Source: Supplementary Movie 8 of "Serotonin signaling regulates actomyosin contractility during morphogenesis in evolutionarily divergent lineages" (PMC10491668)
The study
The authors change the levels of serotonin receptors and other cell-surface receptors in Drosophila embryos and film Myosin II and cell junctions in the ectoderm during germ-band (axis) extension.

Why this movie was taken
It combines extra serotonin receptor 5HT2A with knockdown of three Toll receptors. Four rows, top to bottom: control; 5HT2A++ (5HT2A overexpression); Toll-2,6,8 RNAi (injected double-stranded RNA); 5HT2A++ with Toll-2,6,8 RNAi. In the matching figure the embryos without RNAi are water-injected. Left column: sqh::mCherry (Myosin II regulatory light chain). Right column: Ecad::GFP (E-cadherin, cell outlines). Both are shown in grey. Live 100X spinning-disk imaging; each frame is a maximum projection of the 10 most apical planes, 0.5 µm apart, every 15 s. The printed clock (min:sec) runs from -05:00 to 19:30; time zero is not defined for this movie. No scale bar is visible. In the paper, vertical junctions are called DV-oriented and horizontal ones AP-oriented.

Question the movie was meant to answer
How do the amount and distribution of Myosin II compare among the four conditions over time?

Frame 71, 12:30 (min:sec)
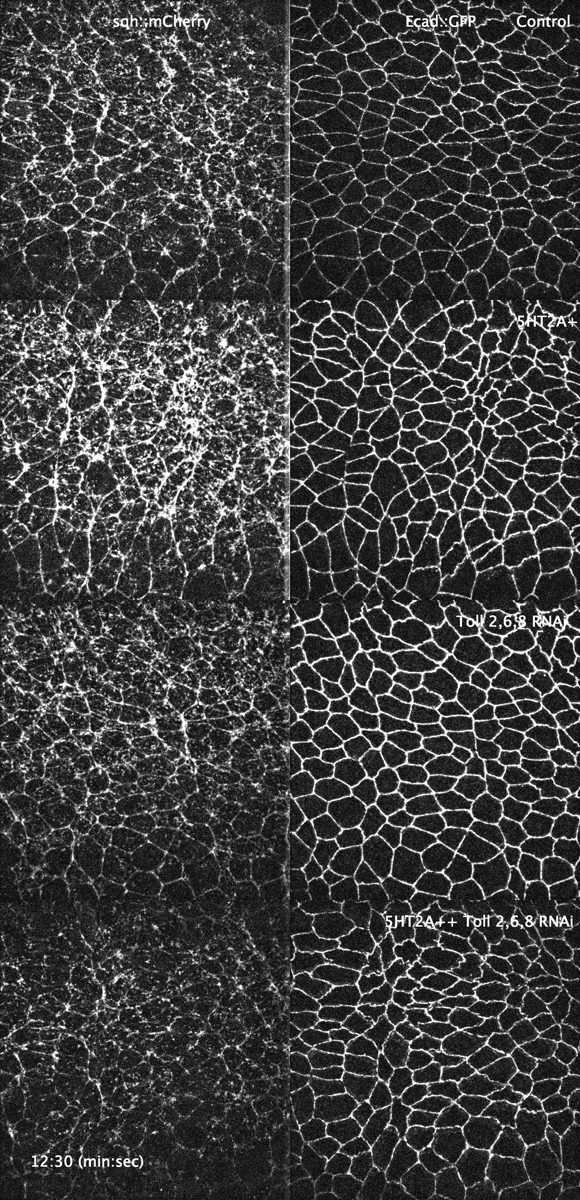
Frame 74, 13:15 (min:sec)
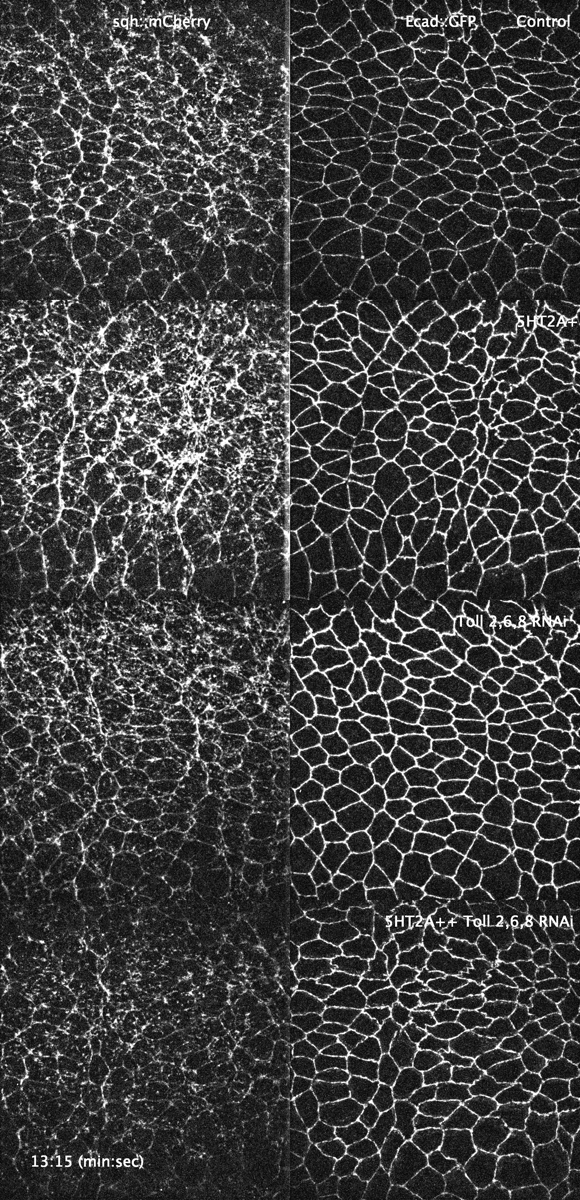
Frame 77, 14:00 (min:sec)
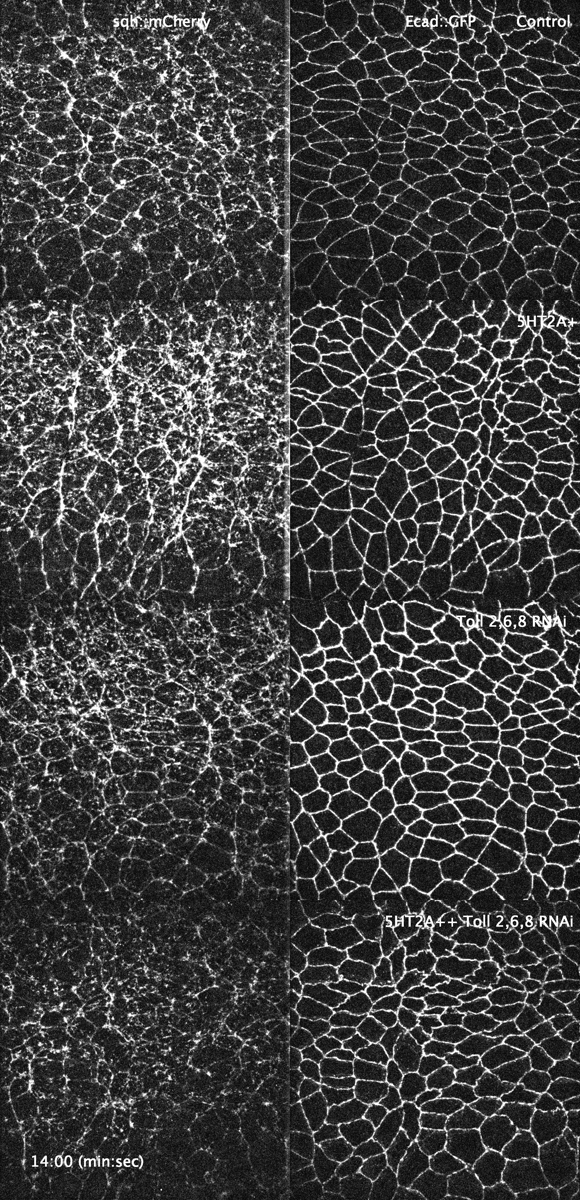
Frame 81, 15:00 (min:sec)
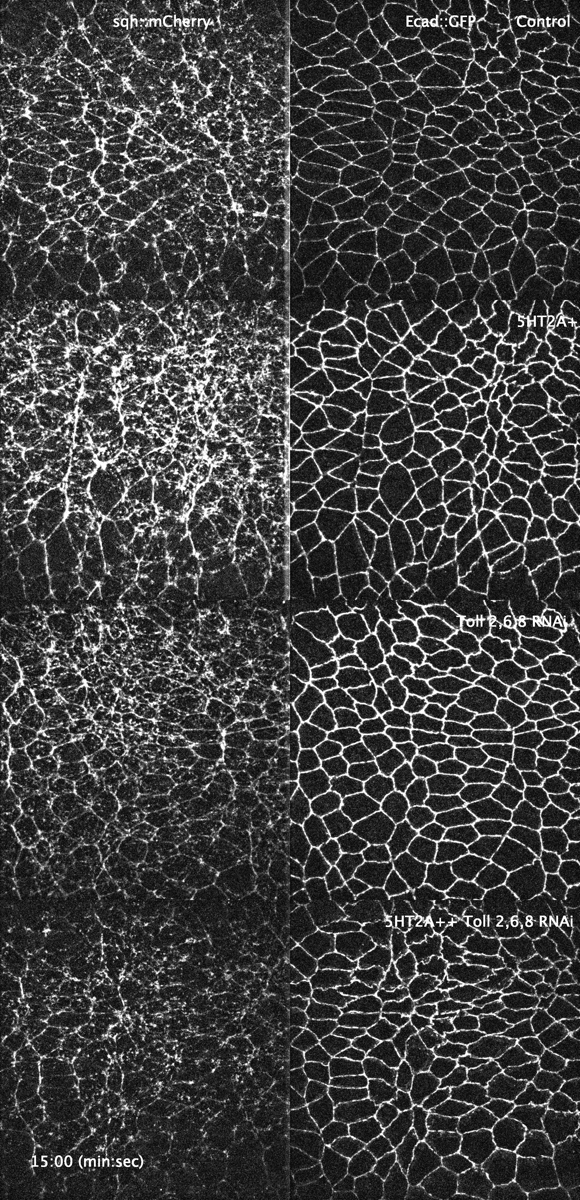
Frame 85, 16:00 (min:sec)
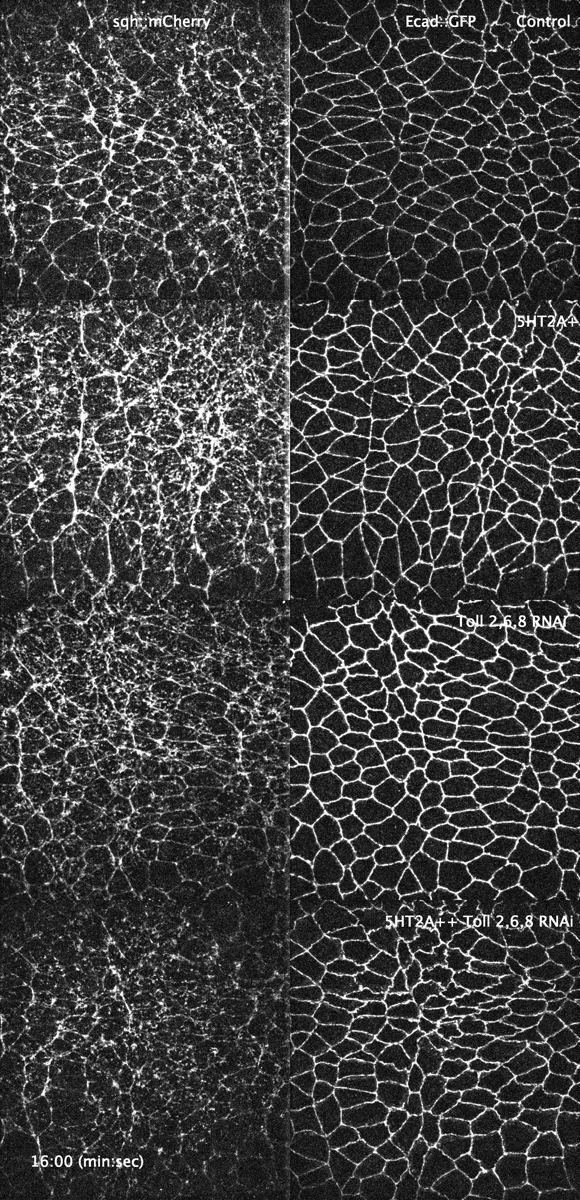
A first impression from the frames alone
A supracellular cable loses E-cadherin and heals repeatedly, then straightens. Seen: E-cadherin and Myosin II weaken together on one stretch of cable (widest about 12:45, closed by 13:15). E-cadherin is lost again at 14:15 and more weakly at 15:30, each time recovering within 15-45 s, while neighbouring outlines stay sharp. The episodes are about 75-90 s apart. The cable then becomes nearly straight and many cells long. Inference: pulsatile load may exceed what adhesion can hold at a weak spot, and each failure may trigger re-recruitment of adhesion and contractility. Only three episodes are seen, so a rhythm is not established. The border could instead dip below the 10 projected planes as neighbouring apices contract.

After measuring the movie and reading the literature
A myosin cable repeatedly fades and returns
In one fly embryo with extra serotonin receptor, one stretch of one long contractile cell border dimmed three times, 75-90 seconds apart, and came back fully or partly each time; adhesion and motor protein dimmed together, and whether the border weakened or only dipped out of the imaged layer cannot be told.

What cannot be tested comes first. The movie is a projection, so no measurement here can tell a border that loses its proteins from one that dips out of the imaged layer. Recoil along the cable was judged only by eye.

What is seen: in one 5HT2A++ embryo, one stretch of one long DV cable fades in E-cadherin three times, with minima at 12:45, 14:15 and 15:30. E-cadherin falls from 130-154 to 62-67, and Myosin II dims with it, from 195-216 to 124-141 (r=0.94). The rest of the panel stays sharp and steady. Counting gaps of at least 8 px with clear Myosin loss, the detector gives 6 hits on this cable and none elsewhere in the panel, although it was tuned on these episodes.

Several first-reader details fail. Recovery after the second episode is only partial (101), the affected place shifts along the cable, and Myosin never disappears. The third gap is the longest, not the weakest (21 px against 10-11 px), and the slight straightening begins before it, so the proposed order of failure followed by straightening is not supported.

The two main readings are nearly balanced. A brief local dip (about 45%) fits the joint fading of two proteins, the fading tips of abutting junctions and the lack of any two-edged opening. Against it, E-cadherin is already down at frame 82 while Myosin is unchanged, the stretch is no darker than cell interiors, and the dip would have to be fast. Partial loss and return of adhesion (about 40%) fits those points, but no separation was found and no recoil was evident. Flanking Myosin shows no consistent peak at the gaps, so a pulsatile driver is not supported. Two intervals do not make a rhythm.

It did not repeat in either of two other movies. Two of the detector's single-frame hits in the 7 other panels pass the same cut; one is no clear gap, and the other is a true brief loss at a vertex of a control embryo. Sensitivity there is unknown. Nothing links the event to serotonin signalling.

The source paper shows the cables but not these gaps in the figures and passages seen; its Supplementary Figures were not available. The nearest opened work reports rare E-cadherin gaps at vertices in wild type and more in Fimbrin mutants (PMC11888364). What remains new is one cable stretch fading three times with Myosin. Deeper stacks with a membrane marker would decide.

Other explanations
Real, brief partial loss of E-cadherin and Myosin II on a loaded stretch, then re-recruitment: about 40%. For: recurs on a bright cable in a strongly contractile embryo; Ecad falls before Myosin at frame 82; residual signal; rare Ecad gaps under load are known in wild type. Against: no separation and no recoil seen by eye; only 1 cable, 1 embryo.
Pulsatile medial load as the driver: not supported. Myosin in flanks (+-8 to 14 px) is 67 at frame 72, 86 at 78 and 76 at 83, no consistent peak; no cell-by-cell pulse tracking was done.
Display, splice, drift or bleaching artefact: about 5%; the rest of the panel is sharp and steady.
Neighbour exchange or tracing error: about 5%; borders are recognisable before and after, though the automatic path detours at frames 77-78.
Regular rhythm: not testable with two intervals.

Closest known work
Nearest: PMC11888364 (opened, passages): Ecad gaps during axis elongation at 3+-1% of 3-cell and 7+-2% of 4-cell junctions in wild type, 21% and 35% in Fimbrin mutants. Same: Ecad gaps at force-bearing junctions in this tissue. Differs: at vertices, other perturbation. Left as new: three successive fadings, 75-90 s apart, of one cable stretch, with Myosin II dimming too, in one embryo.
PMC5964650 (opened, passages): Myosin-dependent parasegment grooves, deepened by phosphatase depletion. Differs: mid-stage 10, about 2 h later; no minute-scale dips in the passages read.
PMC6258672 (opened, passages): tension and shear affect Ecad levels; mentions vertex Ecad oscillation. Differs: levels, not gaps.
PMC11006394 (opened, passages): Canoe supports junctions under tension. Differs: no repeated cable fading in the passages read.
PMC4915814 (not opened; search hit): parasegmental Myosin boundaries as mechanical barriers.

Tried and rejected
First gap-detector settings missed episodes that were visible and were discarded; the kept setting was tuned on those episodes. A background whole-movie census never finished, so counts cover frames 63-87. All raw hits: main 5HT2A++ 16, control 0, Toll RNAi 1 (edge), double 0; Movie 3 control 38, 5HT2A++ 4; Movie 6 control 6, 5HT2A++ 20. Most Movie 3 and 6 hits lack Myosin loss and fit dimmer, punctate Ecad. Inspected by eye: Movie 6 5HT2A++ candidate is a punctate junction breaking up with milder Myosin loss, not a cable gap. Recoil and medial-pulse timing were not measured properly.

